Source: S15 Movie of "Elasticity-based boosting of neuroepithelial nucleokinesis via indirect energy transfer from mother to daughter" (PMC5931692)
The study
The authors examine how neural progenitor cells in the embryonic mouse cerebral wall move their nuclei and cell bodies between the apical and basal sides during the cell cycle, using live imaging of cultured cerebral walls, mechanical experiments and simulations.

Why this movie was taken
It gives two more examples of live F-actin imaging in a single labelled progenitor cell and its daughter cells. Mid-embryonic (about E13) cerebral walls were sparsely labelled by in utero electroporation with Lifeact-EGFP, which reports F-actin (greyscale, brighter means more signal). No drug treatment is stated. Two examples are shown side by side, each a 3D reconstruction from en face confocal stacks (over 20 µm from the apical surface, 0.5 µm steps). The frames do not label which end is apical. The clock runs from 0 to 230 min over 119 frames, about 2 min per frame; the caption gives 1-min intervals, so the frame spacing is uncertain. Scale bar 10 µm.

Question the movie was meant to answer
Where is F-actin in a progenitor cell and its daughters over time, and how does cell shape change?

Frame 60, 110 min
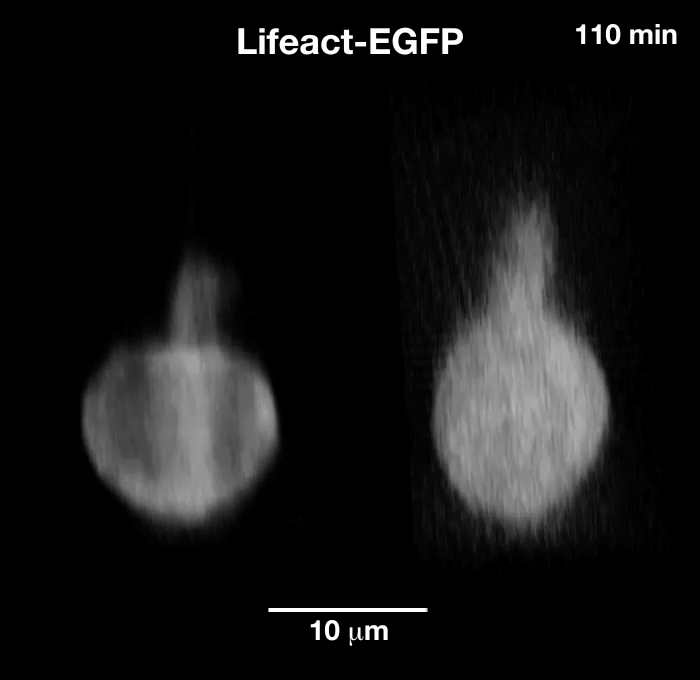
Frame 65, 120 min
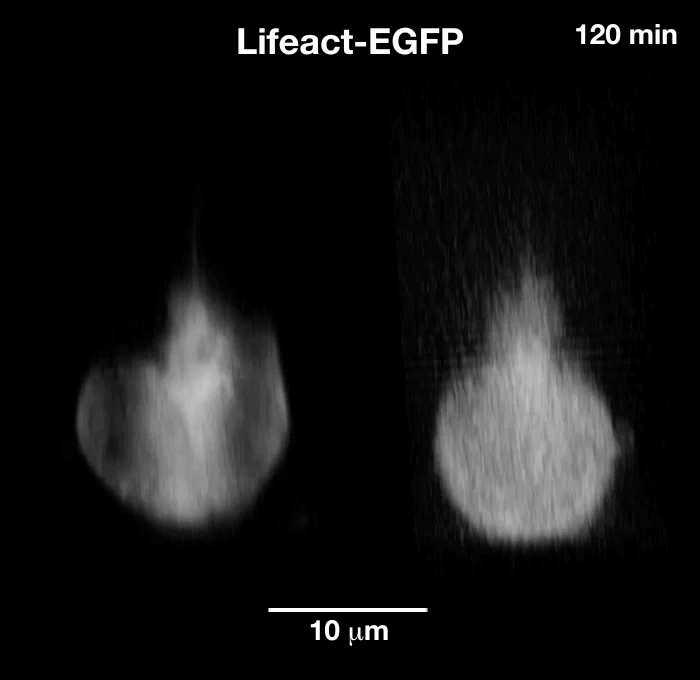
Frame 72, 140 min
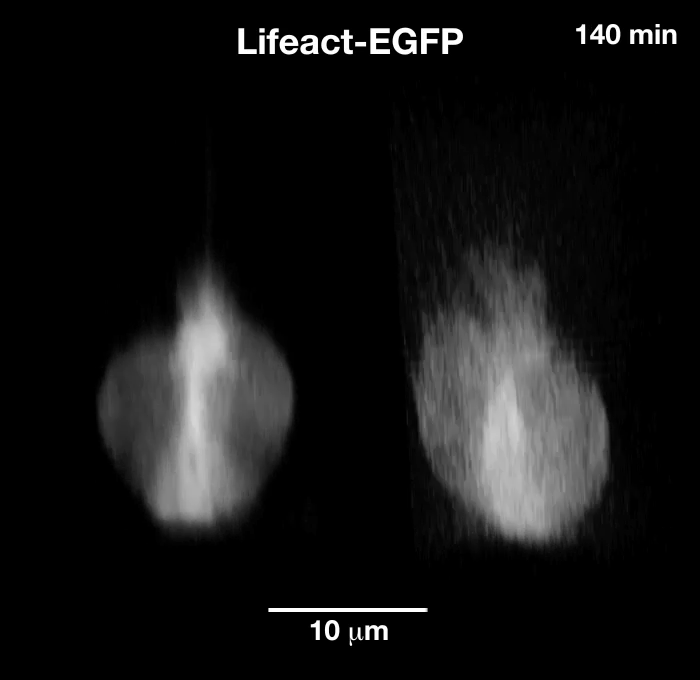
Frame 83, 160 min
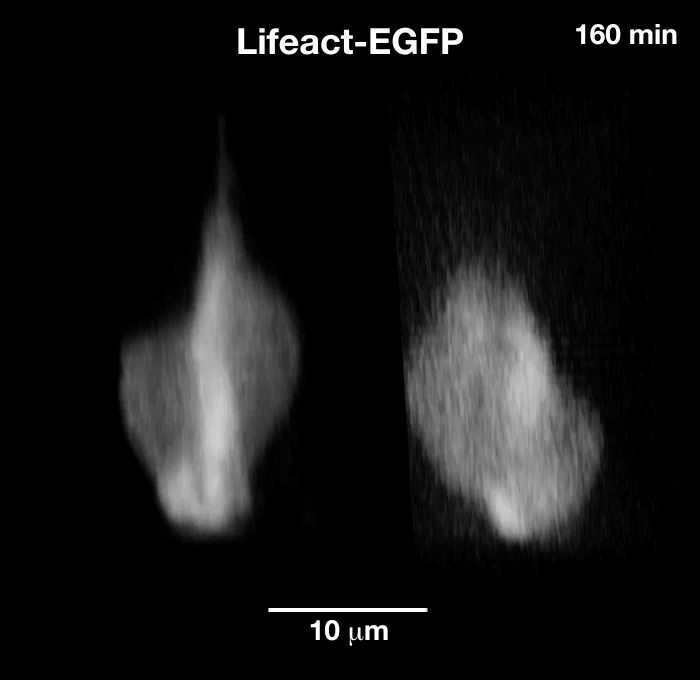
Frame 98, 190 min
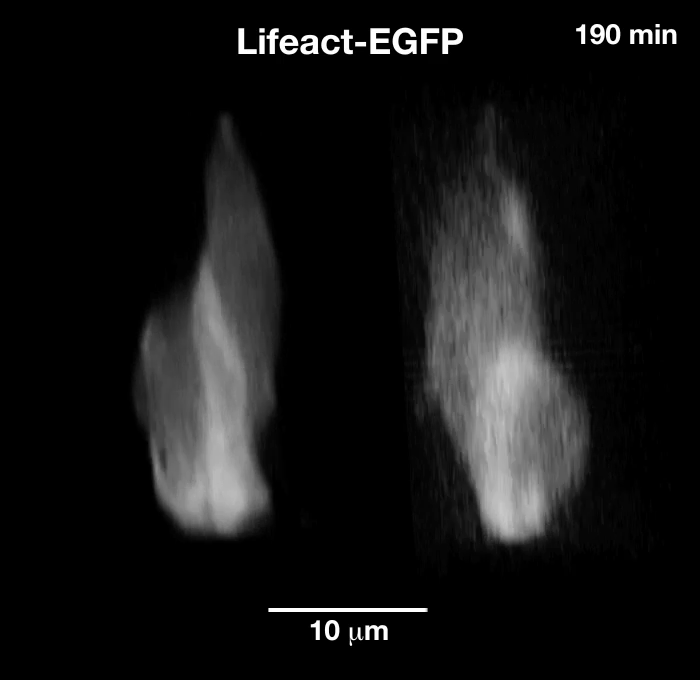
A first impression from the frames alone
An F-actin-poor pore opens inside the daughters' shared apical base and later appears to become the cleft between their apical processes. Seen: from about frame 71 a small dark spot sits just apical to the bright midline strip. It recurs in frames 72, 75 and 78, is a clear oval roughly 1 by 2 µm (by eye) in frame 85, and becomes a slit nearer the surface in frames 92-95. By frames 102-113 two separate F-actin tufts stand there. The notes treat this base as broad and joined. Known: neuroepithelial furrows commonly close basal to apical, leave the midbody near the apical surface and keep junctions until last. Inference: the daughters may separate subapically from an internal gap while F-actin still bridges them at the surface. The pore could be a midbody region, a neighbour inserting between the sisters, or a gap between two actin belts. Continuity between the early spot and the late cleft is not proven.

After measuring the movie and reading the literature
Dark gap between newborn brain cells' feet
In one dividing brain progenitor, and more briefly in a second, a small actin-poor spot sits at the tip of the closing division furrow near the brain's inner surface; it is probably the last open part of the furrow, and the movie does not show that it turns into the later cleft between the daughters' feet.

The tests that would decide the cause could not be run: raw en face planes and a membrane or midbody label for this cell are not available. What follows is position and timing in a projected view.

Neural progenitors divide at the ventricular surface, and their furrow closes from basal to apical. The first reader saw an F-actin-poor spot in the shared base of one daughter pair and suggested that it becomes the cleft between their apical processes.

The early spot is there. In 10 of 10 frames (70-79) the darkest enclosed point of the base lies on the midline, about 8-14% below its weakest surrounding, against 1% in frames 68-69. It moves from 4.7 to 2.2 µm above the base edge over frames 70-77, at the tip of the bright furrow strip, then stops. Its depth is not distinctive: frames 60-67 give 4-9%, and the parent's base and the noisy right cell reach 26-29%. Persistence and movement carry the claim.

That is where the last open part of a closing furrow should be. S14 shows the furrow strip forked around a dark teardrop, then a small spot, then none, but over only two kept frames. The spot at the furrow tip is thus in 2 of 2 scoreable Lifeact divisions, with very different durations. In the single S17 pair, with a membrane label, the tip advances apically without an enclosed pore. I read the spot as the closing ring's lumen, perhaps ending as the bridge, at about 60%.

The claimed continuity is not supported. The spot fades in frames 80-81; an oval or slit appears in 82-86 (25% in frame 85); nothing is left in 87-89. The slit of 90-98 is open to the apical edge, nearly closes in 99-101, and two tufts stand apart from about 107. These are separate episodes at one interface, seen in this sequence in 1 of 2 Lifeact divisions. None is shown to be a hole: signal stays at 111 or more, above the soma median, though blur could fill a narrow gap. Folded protrusions are a serious rival for the oval, since one interphase process in S10 also shows holes and loops.

The paper reports basal-to-apical furrowing and subapical protrusions, but not the spot or cleft (Figs 3, 4, 5, S2). The nearest paper I opened, a review of neural stem cell abscission, describes an open endfoot around the early midbody that is later split by a new junction basal to it. What remains is a live F-actin view, in one cell, compatible with that sequence.

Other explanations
1. One internal gap that opens subapically and becomes the cleft under a surface F-actin bridge (first reader), about 12%. For: all episodes lie within a 24 px (1.5 µm) midline band, and frames 82-86 are enclosed below. Against: lost in 87-89, faint in 80-81; intensity never falls near background, though blur and projection could fill a true gap; not seen in S14 or S17.
2. A neighbour inserted between the sisters, about 8%. For: known in gut organoids and would give an unlabelled gap. Against: the bright sister interface looks unbroken just above (by eye). Neighbours are unlabelled, so it is untested.
3. A fold or loop of lamellipodia-like protrusions, for the 82-86 oval about 30%. For: S10 shows small dark holes in the reconstruction and looped sections in an interphase process (1 process); a darker gap beside a flap appears at the left edge of this pair in frames 97-107. Against: the oval lies on the midline.
4. Midbody region cleared of F-actin, for frames 74-79 about 30%, overlapping with the best explanation. For: position and persistence, longer than S14's ring. Against: no marker.
5. Noise or rendering only: about 5% for the 10-frame spot, about 10% for the shape of the oval. For: depth overlaps the controls. Against: midline in 10 of 10 frames.
Percentages for the spot and for the oval are separate judgements and are not measured.

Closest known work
Nearest: PMC9603694 (opened), review of neural stem cell abscission: the furrow ingresses basal to apical and forms the bridge at the apical membrane; early midbodies sit in an open endfoot, later closed and split in two by a new junction between the daughters, basal to the midbody. Same tissue and geometry; differs in using midbody and junction staining. What is left as new is only a live Lifeact view, in one cell, of an actin-poor spot at that place lasting 10 frames, and an intermittent slit afterwards. PMC6023609 (opened): polarised cytokinesis in gut organoids with a neighbour wedging into the furrow; different tissue. PMC9730121 (opened): F-actin is cleared from the bridge before abscission, mostly HeLa. PMC7142149 (opened): Cep55 and abscission in neural progenitors; passages read give no F-actin pore. PMC5331220 (not opened, abstract only): oxidation clears F-actin at the abscission site.

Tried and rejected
Depth of the dark spot as sole evidence: rejected, because the same test gives equal values before the spot, in the parent's base and in the noisy right cell. A single pore tracked from frame 71 to 102: rejected, lost in frames 87-89 and surface-open afterwards. My first soma intensity box fell partly outside the cell and was replaced by percentiles over the cell area. In S14 the detector's best point lies away from the furrow tip in most frames, and from 163 on mostly beside a neighbouring endfoot, so only the points at 145 and 147 were used, after they had been seen by eye. Searches for en face separation of sister endfeet and end-on ring closure in epithelia gave no closer match.

